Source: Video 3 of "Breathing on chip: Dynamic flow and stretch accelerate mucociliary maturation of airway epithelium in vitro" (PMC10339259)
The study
The authors grow primary human bronchial epithelial cells at an air-liquid interface (ALI), either on conventional static culture inserts or on a flexible porous membrane in a microfluidic chip perfused with medium, with or without added airflow and stretch. They test how these conditions affect differentiation and mucociliary clearance.

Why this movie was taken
It is part of the comparison of ciliary activity between culture formats. Left panel: insert culture; right panel: chip culture; same donor, both at day 14 of ALI. It is not stated whether this chip received airflow and stretch; the accompanying text compares inserts with perfused chips. Label-free phase-contrast high-speed video; grey levels are optical contrast, not a marker. For imaging, inserts were washed and returned to ALI, while chips were kept submerged. Methods give 200 frames per second; the printed clock runs from 0.005 to 1.980 s, but this file has only about 61 frames, so fast motion may be undersampled. Scale bar 10 µm.

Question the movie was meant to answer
How does ciliary beating compare between insert and chip cultures of the same age and donor?

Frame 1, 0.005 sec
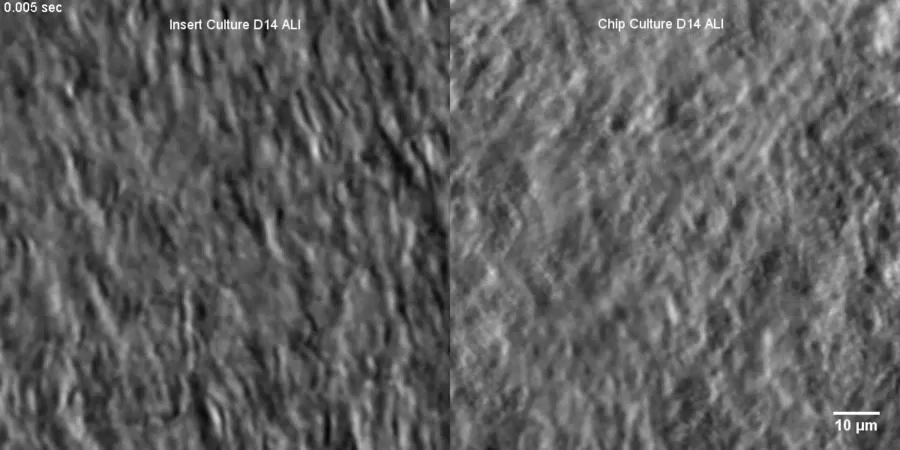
This is human bronchial epithelium seen en face, with each panel spanning roughly 95 µm, enough for dozens of cell apices. In mature airway epithelium, basal cells give rise to mucus-secreting goblet cells and multiciliated cells. Each multiciliated cell carries some 200 or more motile cilia about 6-7 µm long. Axonemal dyneins use ATP to slide microtubule doublets and bend each cilium through an effective and a recovery stroke, typically around 10 times a second, and neighbours coupled through the airway liquid can beat in metachronal waves that carry mucus. Day 14 at ALI is usually still partway through ciliogenesis, so the comparison probes how far each format has built a beating surface.

In this instant, the insert surface shows elongated streaks several micrometres long that share a rough orientation. They could be apical folds, cell borders, the liquid film or cilia; phase contrast alone does not say which. The chip epithelium has a finer, granular relief with short oblique ridges in places, and submersion or a different focal plane could account for part of that difference. Neither texture proves ciliation. A still cannot show beating, so frequency, coordination and active area remain open in both cultures.

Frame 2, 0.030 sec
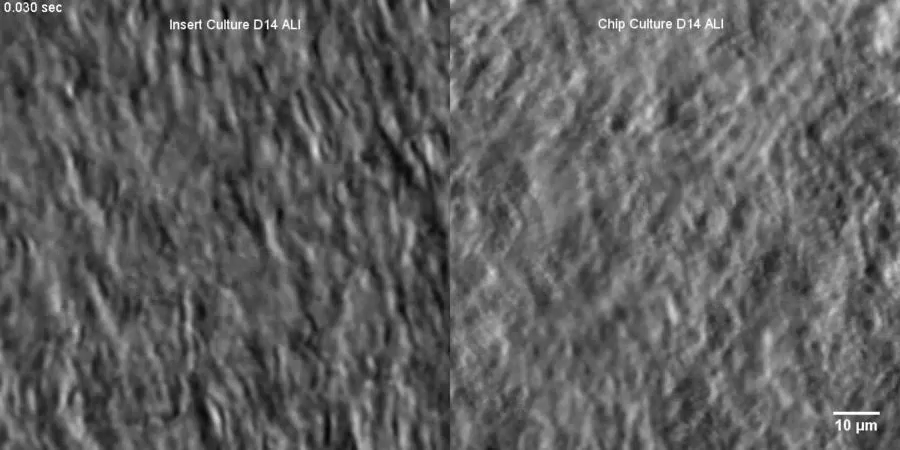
Small groups of cells in both epithelia are moving something at their apical surface, probably beating cilia. Within 25 ms, fine bright and dark detail changes in scattered patches, from about one cell apex across to several apices wide, while the surface between them is almost unchanged. On the insert these patches include the central smooth area and others spread around it; on the chip they are dotted over much of the field. In a few patches of each culture the detail already partly inverts, which is fast enough for a cilium beating near 10 Hz, since it would cover a quarter of its cycle or more in this time. Slow mucus drift would shift detail, not invert it in place.

The insert's long streaks keep their position and outline, so they are more probably fixed relief, such as apical folds or cell borders, than moving cilia. One interval shows change but not yet a repeating stroke. Video compression can freeze weak texture, so quiet areas may still hold low-contrast cilia.

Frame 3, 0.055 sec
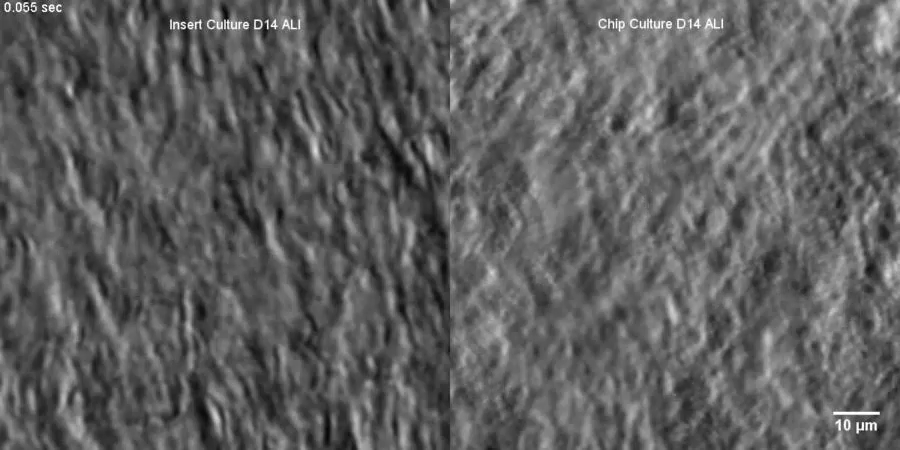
The active patches in both epithelia now show the back half of a stroke: 50 ms after the first view, much of their fine bright and dark detail has swapped. A cilium beating near 10 Hz would be half a cycle on by now, with its shaft on the opposite side of its path, so this reversal in place is what dynein-driven beating should look like from above. It happens on the insert and the chip alike, in patches separated by quiet surface.

The patches do not all change together. Some chip patches altered most in the previous 25 ms and little in this one, whereas others do the opposite, so separate cells are at different points in their cycle. The insert's long streaks and the chip's coarser ridges hold still, which keeps them as fixed relief instead of cilia. Individual cilia are too fine and crowded to trace here, so stroke direction stays open.

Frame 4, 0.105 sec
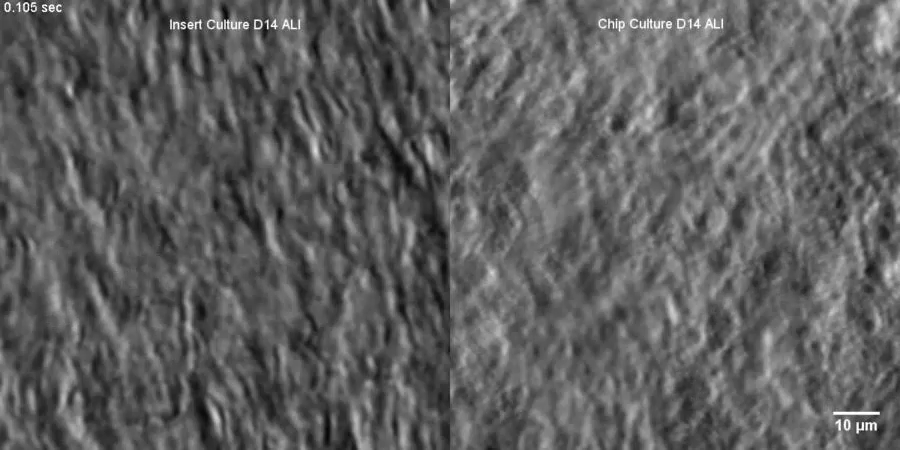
The cells in both epithelia keep beating, and their patches now separate by timing. At 100 ms after the first view, some central and lateral patches on the chip have partly returned to their starting pattern, as a cilium near 10 Hz should after one full cycle. An isolated chip patch about 12 µm across, close to the size of one apex, is instead nearly the inverse of its starting pattern, so it is on a different cycle length. The insert patches also change, with few of them back at their starting pattern. Each multiciliated cell therefore seems to run at its own rate or phase.

The tissue itself does not drift, and the long streaks on the insert and the granular relief on the chip stay in place, so this is movement at the apical surface of particular cells, not cells or membrane shifting. No difference between the formats stands out.

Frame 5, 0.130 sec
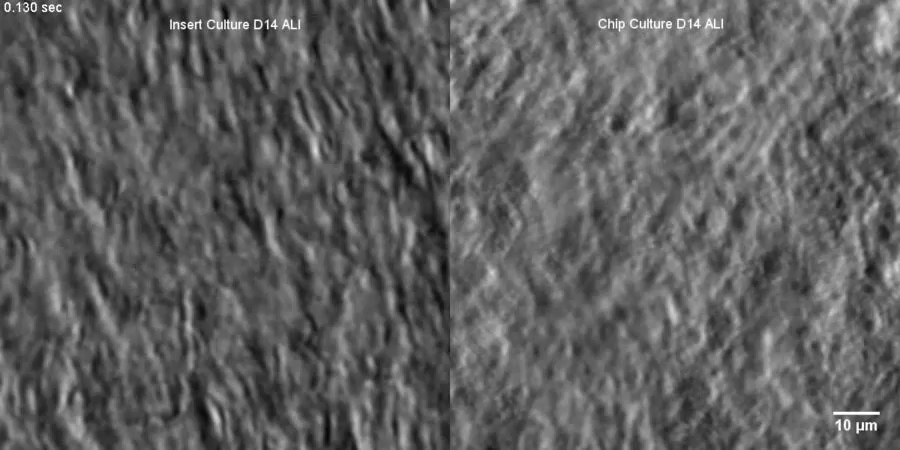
The slower-beating cells come back toward their starting pose. At 125 ms after the first view, one cycle at 8 Hz, the isolated apex-sized chip patch and an upper insert patch partly regain the pattern they began with. Other patches, one toward the edge of the insert and one on the chip, are closer to the inverse of theirs, so they run faster or slower than that. This return in place is the second half of a cycle and makes ciliary beating a stronger reading than random texture change or compression.

The fixed streaks and granular relief again stay put. A still surface does not measure transport: the insert had been washed, so it may have little mucus left to carry, and the beating patches are separated by quiet cells. Beating is present in both cultures, and neither looks clearly ahead.

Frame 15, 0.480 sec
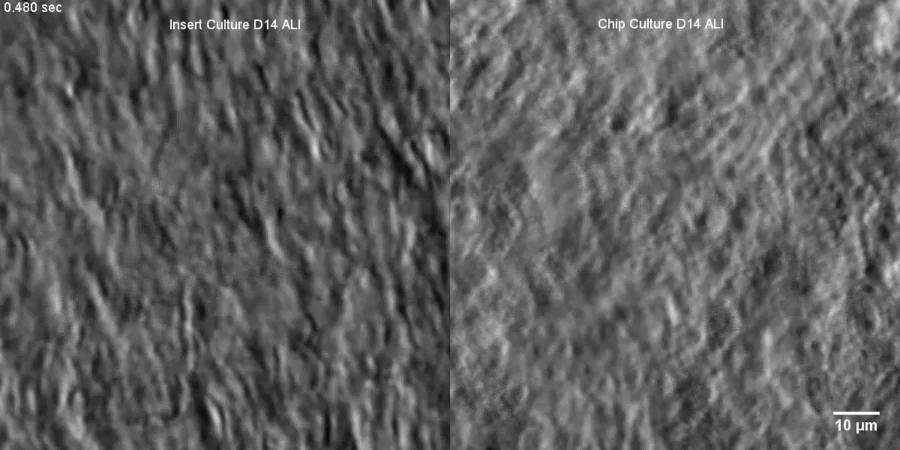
Both epithelia sustain their beating through these 350 ms. The isolated chip patch darkens at about 0.205, 0.330 and 0.480 s, and an insert patch at about 0.180, 0.305 and 0.380 s, so each completes roughly two to three strokes. Spacings of about 75-150 ms correspond to something near 8-10 Hz once the coarse sampling is allowed for, an ordinary airway rate. These cells have therefore already docked basal bodies and grown working axonemes by day 14.

The same patches stay active and the quiet surface between them stays quiet, so the pattern probably maps which cells are ciliated. Goblet, basal and still-maturing cells could fill the gaps, as could cilia outside the focal plane. The chip cells are not displaced, so there is no sign of the membrane being stretched during this interval.

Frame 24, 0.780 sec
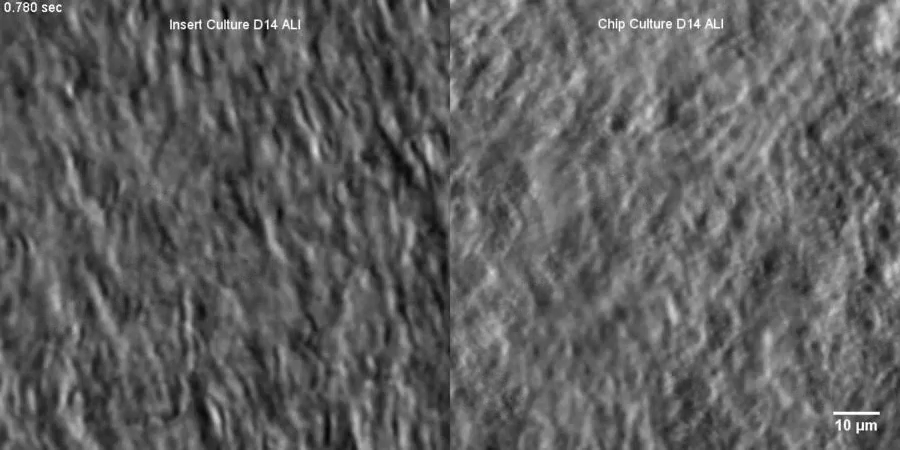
The ciliated cells in both epithelia keep a steady rhythm, and with 0.78 s covered their rates can be estimated: about 7.5-9.5 Hz in insert patches and about 7-10.5 Hz in chip patches. The ranges overlap, so neither format beats clearly faster. On the insert, the central patch is one part of a larger irregular group spanning many micrometres, probably several adjoining multiciliated cells. On the chip, more of the patches are separate and near the size of one or two apices.

A scattered pattern like this suits airway differentiation. Between two adjacent cells, the one that activates Notch becomes secretory and the one that escapes becomes multiciliated [PMC10202488], which would leave beating apices among non-beating ones. The movie carries no cell-type marker, so the identity of the quiet cells is a guess. The long ridges and granular relief do not take part.

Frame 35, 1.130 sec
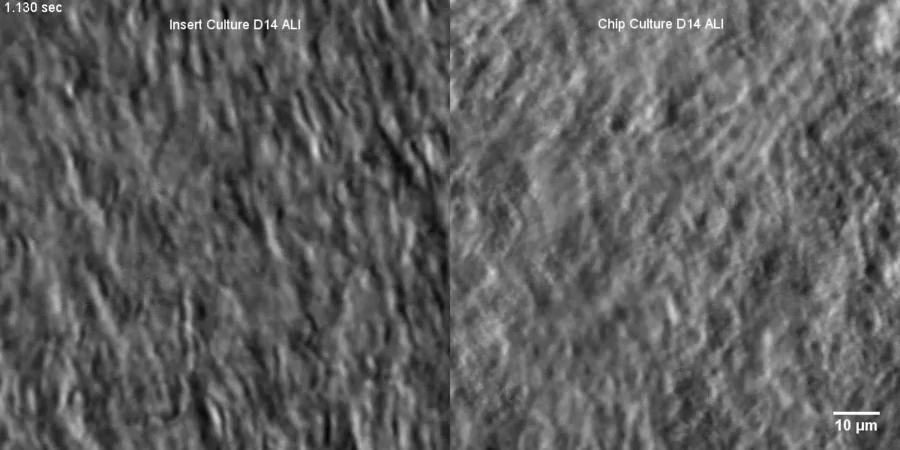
The same cells go on beating through these 350 ms, about three strokes at 8-9 Hz, with no visible weakening in either epithelium. Motile airway cilia normally beat continuously while dyneins have ATP, so sustained activity in fixed places is what working multiciliated cells should show. Activity neither spreads nor retreats, as expected, because building new cilia takes hours to days.

The insert's long ridges run through beating and quiet areas alike and hold their kinks and branch points in both. They are therefore not a map of where cilia are, and neither is the chip's fine relief. The moving signal is a faint, fine-grained change on top of that relief, probably because many crowded cilia, seen from above, produce low contrast. Quiet regions may still contain weak or out-of-focus cilia, but beating is present in both formats.

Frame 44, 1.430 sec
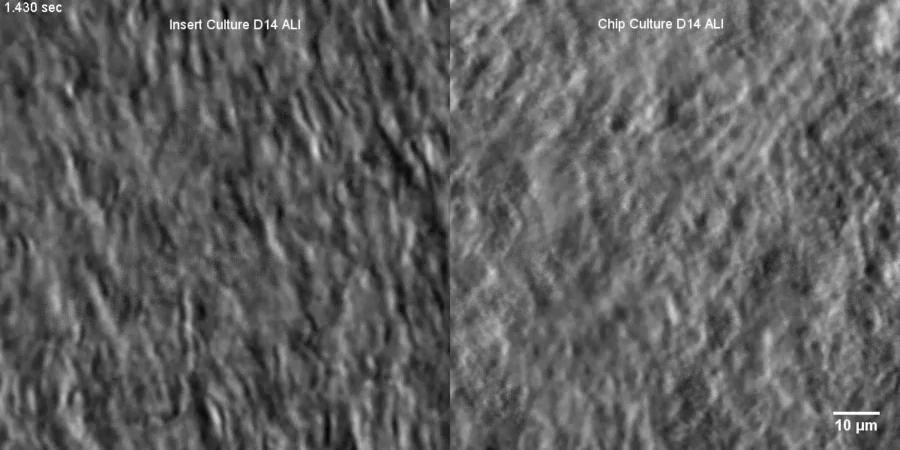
Both epithelia keep beating over these 300 ms, and each patch holds close to the rate it had earlier. An upper insert patch stays near 9 Hz and its neighbour near 7.5 Hz, while the apex-sized chip patch stays near 8 Hz and darkens again at about 1.230 and 1.330 s. Rates this steady suggest mature dynein motors with a constant ATP supply rather than cilia that twitch or stall.

The difference between insert patches is also biologically useful. Cilia on one cell were found to share a frequency in other bronchial cultures [PMC5799192], so patches at different rates are probably different cells or groups of cells, not one sheet driven together. The ridges and granular relief hold in register. The two formats look alike in rate, and these small fields do not rank them.

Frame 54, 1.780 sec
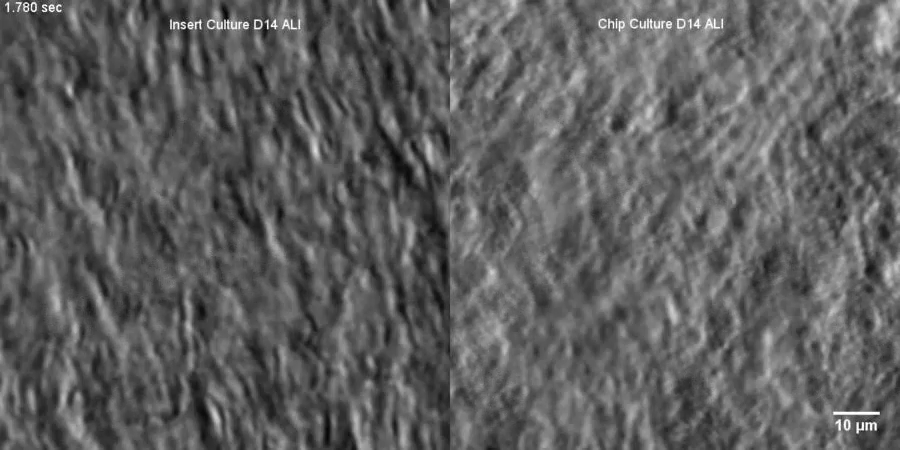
Beating continues in both epithelia over these 350 ms: the isolated chip patch darkens at about 1.480, 1.605 and 1.730 s and an insert patch at about 1.505, 1.630 and 1.780 s. After almost 1.8 s, rates only 1-2 Hz apart can be told apart. Two adjoining patches on the chip run near 10.7 and 9.8 Hz, and insert patches range from about 7.5 to 9.3 Hz. Neighbours at different rates keep slipping out of step, so these cells are not phase-locked into one wave across the field. Coupling within a cell or a small group could still be strong.

That matters for function, because mucus transport needs many cells pushing in a common direction, not just cilia that move. At day 14 both surfaces have working cilia in scattered places, with weak coordination between some patches. The fixed ridges and granular relief remain still, and no clear advantage for either format appears here.

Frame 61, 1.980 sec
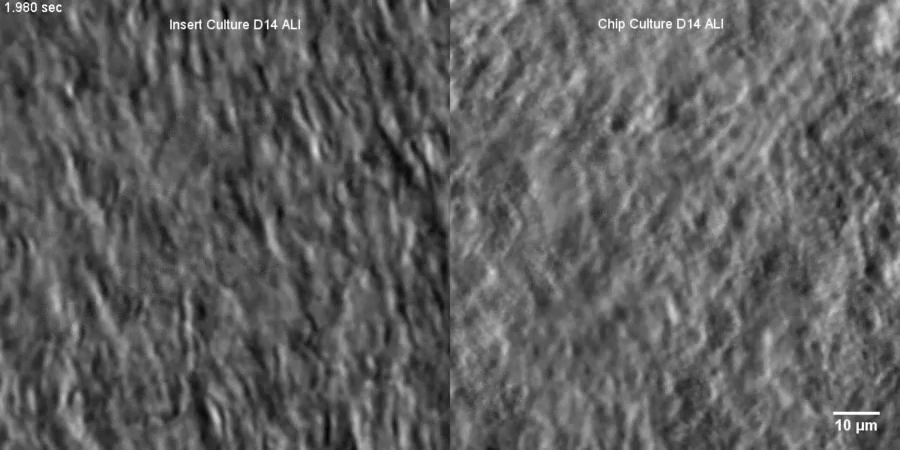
The ciliated patches in both epithelia are still beating at the end, with about the same strength and place as at the start, while the insert's long ridges and the chip's granular relief have stayed in register. Over these last 200 ms most patches complete one and a half to two strokes.

Across almost 2 s, moving patches cover about 17% of the insert field and about 27% of the chip field. The area with a clear local rhythm is almost equal, near 13% and 14%, because part of the chip's extra activity is weak and irregular. Typical rates are also alike, close to 8 Hz in both. These fields therefore support working cilia in both formats at day 14, without a reliable advantage for either. Focus, submersion and compression affect which cilia are seen, so the fractions are lower limits. Basal-body and axoneme staining of the same fields would separate unciliated cells from cells with still or hidden cilia.

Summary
In airway epithelium, multiciliated cells move the overlying liquid by bending cilia with axonemal dyneins, and transport depends on how many cells beat and how well they are aligned. Both cultures already have beating cells at day 14. From 0.005 to 1.980 s, fine detail in scattered patches changes rhythmically in place, while the insert's long ridges and the chip's granular relief stay fixed and the tissue does not shift.

The beat shows first as a reversal: between 0.005 and 0.055 s, bright and dark detail in the patches largely swaps, then some patches return toward their starting pattern after 100 ms and others after 125 ms. Insert patches beat mostly at about 7.5-9.5 Hz and chip patches at about 7-11 Hz, and individual patches hold their rate throughout. The insert's active cells lie partly in one irregular group of several apices; the chip's are more dispersed, many about 11-13 µm across, close to one apex. Individual cilia, stroke direction and cell type are not resolved.

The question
For these two fields, ciliary beating looks similar. The typical local rate is about 8 Hz in both. Moving patches cover about 17% of the insert field and 27% of the chip field, but the area with a clear rhythm is nearly the same, about 13% and 14%. The extra chip area is mostly weak and irregular, and its size depends on where the threshold is set, so I would not call it an advantage. One small field of each cannot represent whole cultures, and washing, submersion and focus differ or may differ between them. Compression can also erase weak motion in areas that look quiet. Retained frames are 25-50 ms apart, so a beat faster than 20 Hz could appear slower than it is.

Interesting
1. Similar beating need not mean similar clearance. In the paper's separate bead movie at day 14, accumulated tracks spread from about 4% to 24% of the chip panel, many of them curved, but only to about 12% of the insert panel. In other bronchial cultures, beads did not move significantly while ciliated cells were few, and rotating flow appeared once ciliation increased [PMC5799192]. The formats could differ in ciliated area over larger distances, alignment or mucus properties. Confidence is moderate, because the fields differ and this movie shows no flow. Mapping beat direction and bead paths over the same large field would test it.

2. Neighbouring patches run at different rates: two adjoining chip patches near 10.7 and 9.8 Hz, and insert patches from about 7.5 to 9.3 Hz. Cilia on one cell were found to share a frequency [PMC5799192], so these are probably separate cells or groups without phase-locking between them. I am fairly confident of the difference and less so of the cell boundaries. Full-rate video with ZO-1 labelling would show whether each rate belongs to one cell.

3. Beating patches lie among quiet surface, as expected if Notch signalling assigns adjacent cells to secretory and multiciliated fates [PMC10202488], although immature or out-of-focus cilia could also leave gaps. The mosaic is clear, its cause uncertain. Acetylated-tubulin, basal-body and mucin staining of the same field would separate these. The insert's ridges pass through beating and quiet areas alike, so they do not mark where the cilia are.

